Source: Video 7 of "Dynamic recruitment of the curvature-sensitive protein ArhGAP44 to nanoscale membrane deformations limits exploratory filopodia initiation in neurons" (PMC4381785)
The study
The authors culture rat hippocampal neurons and ask what controls the formation of exploratory filopodia, the thin, actin-based, finger-like extensions that dendrites use to sample their surroundings. They alter the levels of ArhGAP44, a protein that inactivates the small GTPases Rac1 and Cdc42, or of the GTPases themselves, and film dendrites live.

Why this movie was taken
It belongs to a set testing how each GTPase affects dendrite shape and dynamics. The neuron was transfected with wild-type human Rac1 at day 11 in culture and imaged alive 24 h later on a spinning disc confocal microscope. A single stretch of dendrite is shown in one greyscale fluorescence channel; the caption does not say whether the signal is tagged Rac1 or a co-expressed marker. Brightness therefore should not be read as Rac1 activity. There is one panel, with one frame every 60 s and a printed clock running from 0 to 8 min. Scale bar 2 µm.

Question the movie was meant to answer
In a neuron with extra Rac1, does the shape of the dendrite change over several minutes, and if so where and how?

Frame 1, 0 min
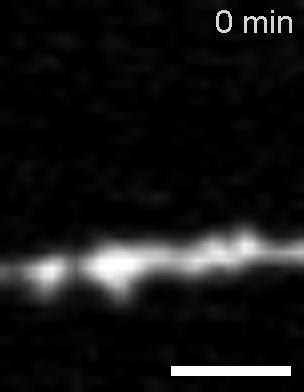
This dendrite belongs to a young hippocampal neuron, about 12 days in culture, an age at which such neurons typically are still extending exploratory filopodia and beginning to make spines. Its shaft is held up by microtubules, and beneath the membrane lies an actin cortex from which protrusions grow when filaments polymerise against the membrane. From work in many cells, GTP-bound Rac1 acts through the WAVE complex to switch on Arp2/3, building branched actin that tends to make broad, sheet-like protrusions, whereas Cdc42 and formins are more often tied to straight bundles. Dendritic filopodia blur that divide, because in cultured cortical neurons most contain Arp2/3 and lack the bundler fascin (PMC9998662). GAPs such as ArhGAP44 push Rac1 back to its inactive state. Adding wild-type Rac1 enlarges the pool that the neuron's own activators can load, so the test is whether and where the membrane pushes out.

At the start the dendrite is thin, roughly half a micrometre across, and uneven, with swellings along the shaft. Two stubby, tapering bulges reach no more than about half a micrometre from one flank, and a low bump rises from the other; no long filopodium is present. The bulges could be nascent protrusions, stubby spines or cytoplasm-filled varicosities. The brighter swellings probably hold more volume or marker, and one frame cannot say which sites are active.

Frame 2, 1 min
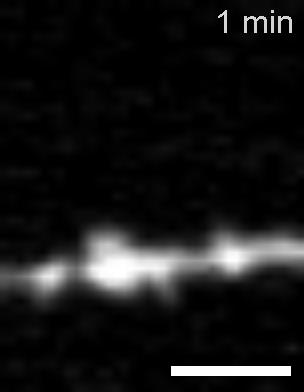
Within a minute the dendrite remodels its edge at several separate sites while the shaft stays in place, so the membrane is being pushed out and drawn back locally. The large swelling sends a broad, blunt lobe about 0.3 µm outward on the flank that was smooth there, and its tapered tip on the opposite flank rounds off. A short new spur sits about 0.7 µm farther along that same flank; it could be a fresh protrusion or the old tip shifted sideways, and one-minute sampling cannot separate these. The neighbouring double bump condenses into one compact swelling and the shaft beside it thins, perhaps as cytoplasm redistributes. The smaller swelling at the other end barely changes.

Such fast, reversible change fits actin turnover, and the blunt lobe would suit Rac1-driven branched actin. However, cytoplasmic flow or a slight focus shift could contribute, and without a control dendrite the extra Rac1 cannot be credited.

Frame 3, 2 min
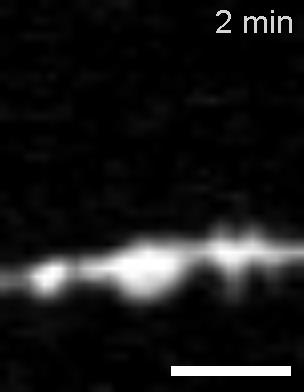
The dendrite withdraws membrane at one site while pushing it out at others. The blunt lobe was caught in one frame only, so it lived less than two minutes: it is gone, and the shaft beneath it has narrowed from about 1.1 to 0.6 µm. The large swelling now lies about half a micrometre farther along, filling the gap between its former position and the spur, which is no longer separate. The swellings on either side hold their places, so this is not drift of the whole dendrite. Either the varicosity's contents moved along the shaft, or actin disassembled at the lobe while new filaments widened the adjacent flank; the frames cannot separate these.

The neighbouring swelling keeps the bump it already carried, raises a second one about half a micrometre farther along the same flank, and pushes out a narrow spur, 0.4–0.5 µm long, on the other. A fainter stub, under 0.2 µm, also appears beyond the spur. The spur is filopodium-like but short, so the extra Rac1 is not accompanied only by broad lobes. Rac1 cycling between active and inactive states could produce such brief, scattered protrusions, but its activity is not measured here.

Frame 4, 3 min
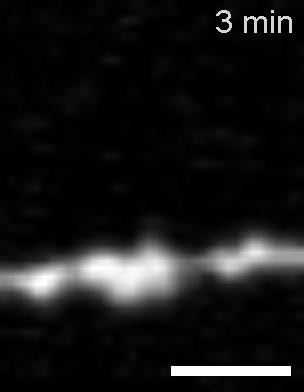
The dendrite takes back its narrow protrusion and reshapes the large swelling, so neither form is stable over a minute. The spur on the neighbouring swelling was seen only at 2 min and has gone, along with the older of the two bumps opposite it; the newer bump remains. The spur's actin probably depolymerised or was pulled in before it could lengthen or stabilise, although a thin process could also have tilted out of focus.

The large swelling spreads about half a micrometre back toward the small one and becomes lobed, while the shaft on its other side thins from about 0.6 to 0.4 µm and dims. Thickening on one side with thinning on the other suggests that cytoplasm is shifting along the shaft. A blunt bump about 0.3 µm high now stands out on one flank, but its bright body lies within 0.1 µm of where the membrane already was. The dendrite therefore carves much of this bump out by narrowing the shaft on the neighbour's side, rather than by pushing it outward. Only a faint, narrow tip, about 0.25 µm long, is new growth; local actin assembly, possibly downstream of Rac1, could drive that tip, but the body's shape is no evidence for it.

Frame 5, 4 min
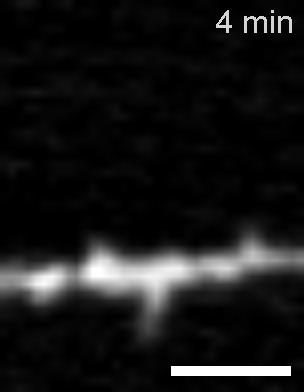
The dendrite now sends out its longest protrusion so far: a slender, filopodium-like process reaching about 0.8 µm from the large swelling, where there was only rounded membrane a minute ago. Its tip lies about 0.5 µm beyond the swelling's former edge, so narrowing of the swelling alone cannot explain it. Growth on this scale within a minute fits actin polymerising at the membrane, although a process already present could have swung into focus. Its dim tip may be thin or tilted.

The swelling meanwhile flattens along the shaft and the thinned stretch beside it refills, strengthening the case for cytoplasm moving along the dendrite. Its blunt bump is gone, and another rises about 0.8 µm away on the same flank, while the neighbouring swelling's surviving bump sharpens into a faint point. Extra Rac1 thus coexists with narrow as well as blunt protrusions. The two forms need not use different machinery: in cortical neurons Arp2/3 lies along the length of most dendritic filopodia (PMC9998662), so the slender process could also be built from branched actin, which the movie cannot show.

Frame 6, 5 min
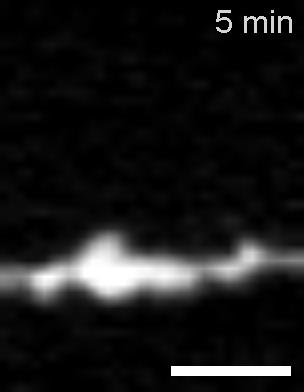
The dendrite dismantles its longest protrusion within a minute and broadens elsewhere, so it swaps a slender form for a blunt one. The 0.8 µm filopodium-like process is gone and the flank at its base is nearly flat. Its actin probably depolymerised or was pulled back, though tilting out of focus remains possible. It was seen in only one frame, like the earlier spur, so neither narrow process stabilised.

About 0.7 µm along the shaft, the existing bump on the opposite flank thickens into a rounded lobe, advancing about 0.3 µm, and the flank below it bulges by about 0.1 µm, making the dendrite roughly 1.2 µm across there. The lobe would suit branched actin downstream of Rac1, but widening on both flanks suggests that cytoplasm also collects here. The process held less than half of the signal this region gains, so its contents alone could not have filled it. Losses along the rest of the visible dendrite cover only about half of all the gains, so material may also have entered from beyond the view or into focus. The neighbouring swelling's faint point draws into a compact knob while the shaft on either side of it thins, consistent with redistribution along the dendrite.

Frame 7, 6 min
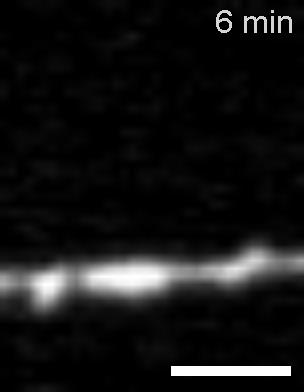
The dendrite now collapses its broadest protrusion: the rounded lobe, which rose as a bump at 4 min and thickened by 5 min, withdraws by about 0.4 µm, and the bulge opposite it shrinks too. The large swelling is left as a smooth spindle about 1.5 µm long and 0.6 µm wide. Loss of the lobe fits branched actin disassembling once local Rac1 signalling falls, perhaps through GAPs, but neither is measured here.

The shaft beyond the spindle also thins, so the lobe's contents did not simply spread into that neighbouring stretch. Cytoplasm may have moved farther along the dendrite, or part of the swelling may have left the focal plane. The neighbouring swelling's knob softens while the shaft beside it partly refills, which again suggests redistribution. The small swelling, steady for most of the movie, lengthens into a blunt taper by only 0.1–0.2 µm, too little to call a new protrusion. Blunt forms thus prove as reversible as narrow ones.

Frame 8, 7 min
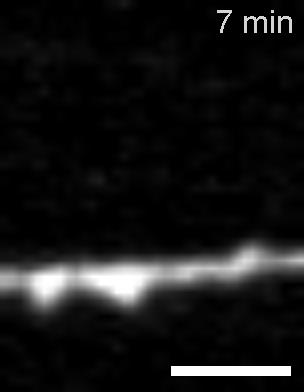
The dendrite turns its smooth spindle into a lopsided, tapering wedge, so the large swelling becomes active again within a minute of its lobe collapsing. The wedge's tip extends about 0.2 µm beyond the spindle's former edge, on the flank where the small swelling also tapers. Meanwhile the swelling's end toward its neighbour draws in by about 0.3 µm and the lower-volume side of the wedge slopes away, so much of the change could be cytoplasm gathering under the tip. Local actin assembly probably helps push the membrane there, and a broad base would suit a branched network downstream of Rac1, but shape alone cannot establish that.

The shaft between the large swelling and its neighbour gains a slight bead as the neighbour's near part thins, consistent with contents redistributing. The small swelling keeps its taper and fills out modestly, so last minute's slight lengthening was not an immediate flicker. No slender filopodium forms.

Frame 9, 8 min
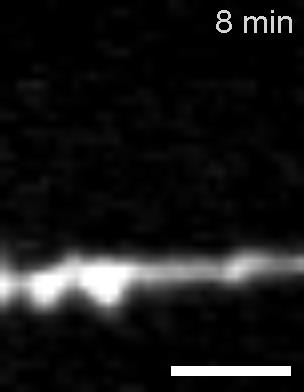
The dendrite keeps its tapered protrusion but moves it: the wedge's tip shifts 0.3–0.4 µm toward the small swelling with almost no gain in reach. The wedge's opposite side draws in, while the small swelling holds its place, so the dendrite has not simply drifted. The varicosity's contents may have slid along the shaft, or actin may have been lost on one side and added on the other.

This whole end of the dendrite fills out. A new swelling, nearly 1 µm across, appears at the edge of view, the shaft leading to it thickens, and a low bump about 0.2 µm high rises as the stretch between the small and large swellings widens. The bead between the large swelling and its neighbour has gone and the neighbour's knob flattens, but these losses are smaller than the gains, so cytoplasm probably also arrives from beyond the view, unless a focus change brightens this end.

Over 8 min, this dendrite changes shape repeatedly around persistent swellings, mostly through blunt forms, with narrow ones seen only briefly. That would suit Rac1-driven branched actin, but without a control or an activity readout, the contribution of extra Rac1 remains unproven.

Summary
Dendrites change shape when actin pushes out the membrane over a microtubule-supported shaft and when cytoplasm shifts along it. In other cells, active Rac1 drives branched actin through WAVE and Arp2/3, and GAPs end the signal. Here the dendrite keeps its overall course while its flanks remodel every minute. At 0 min it carries stubby bulges. A blunt lobe appears at 1 min and is gone by 2 min, when the large swelling lies about half a micrometre farther along and its neighbour bears a short spur, lost by 3 min. The bump that stands out at 3 min is mostly left behind as the shaft beside it narrows. The longest process, about 0.8 µm, appears at 4 min and is gone at 5 min, as a blunt lobe thickens nearby. That lobe collapses by 6 min, leaving a smooth spindle, which becomes a tapered wedge at 7–8 min, when one end of the dendrite fills out. Fast actin turnover probably drives the protrusions, while cytoplasmic redistribution probably accounts for much of the swelling and thinning. Neither was measured, and focus changes may contribute.

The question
Yes, the dendrite changes shape over several minutes, mainly at and between its swellings and on both flanks. Comparing 0, 2, 4, 6 and 8 min shows the large swelling passing from tapered to rounded, flattened with a slender process, spindle-shaped and tapered again. Most changes are blunt; narrow processes are clear only at 2 and 4 min, each in one frame, with a shorter spur at 1 min. Local width changes by about 0.12 µm per minute on average.

The movie does not show that extra Rac1 caused this. Two marker-only dendrites of the same age and study, measured the same way, differ from each other: one chosen as an example of swelling (node) formation changes by about 0.11 µm per minute and also raises and loses blunt bumps, while one chosen as stable changes by about 0.05. A second Rac1 dendrite makes longer slender processes and fan-like patches, so its response is not only blunt. In fixed 14-day neurons, extra GFP-Rac1 raised mature spine density without changing short filopodia or lamellipodia (PMC6675090). These movies are selected examples, and one-minute sampling in a single channel cannot separate actin-driven protrusion from flow or tilt.

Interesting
1. The large swelling moves away by 2 min and its brightest part is back near the starting place at 5 and 8 min, tapered on the original flank at 8 min. The dendrite may have a preferred site there, perhaps an anchored scaffold or a young synapse. Confidence is low, with two returns. Longer movies with actin and PSD-95 markers would test it.

2. The neighbouring swelling's bump, new at 2 min, stays within about 0.1 µm of one spot through 8 min, changing from rounded to pointed to knob-like and flattening, where the shaft also bends slightly. It outlasts every other bump or process in view, so this could be a stabilised protrusion, such as a young spine, or simply a kink. Confidence is high that it persists, low for the cause. Faster volumetric imaging with actin and synaptic markers, with and without Arp2/3 inhibition, would test it.

3. The small swelling stays in place while the large one shifts, with a dim, narrow stretch between them at 0, 1, 2, 4 and 6 min that partly fills at 5 min and most at 8 min. That stretch could restrict exchange and open at times, or simply be thin or out of focus. Confidence is low. Photoactivating a soluble marker in one swelling, alongside a membrane marker, would test it.

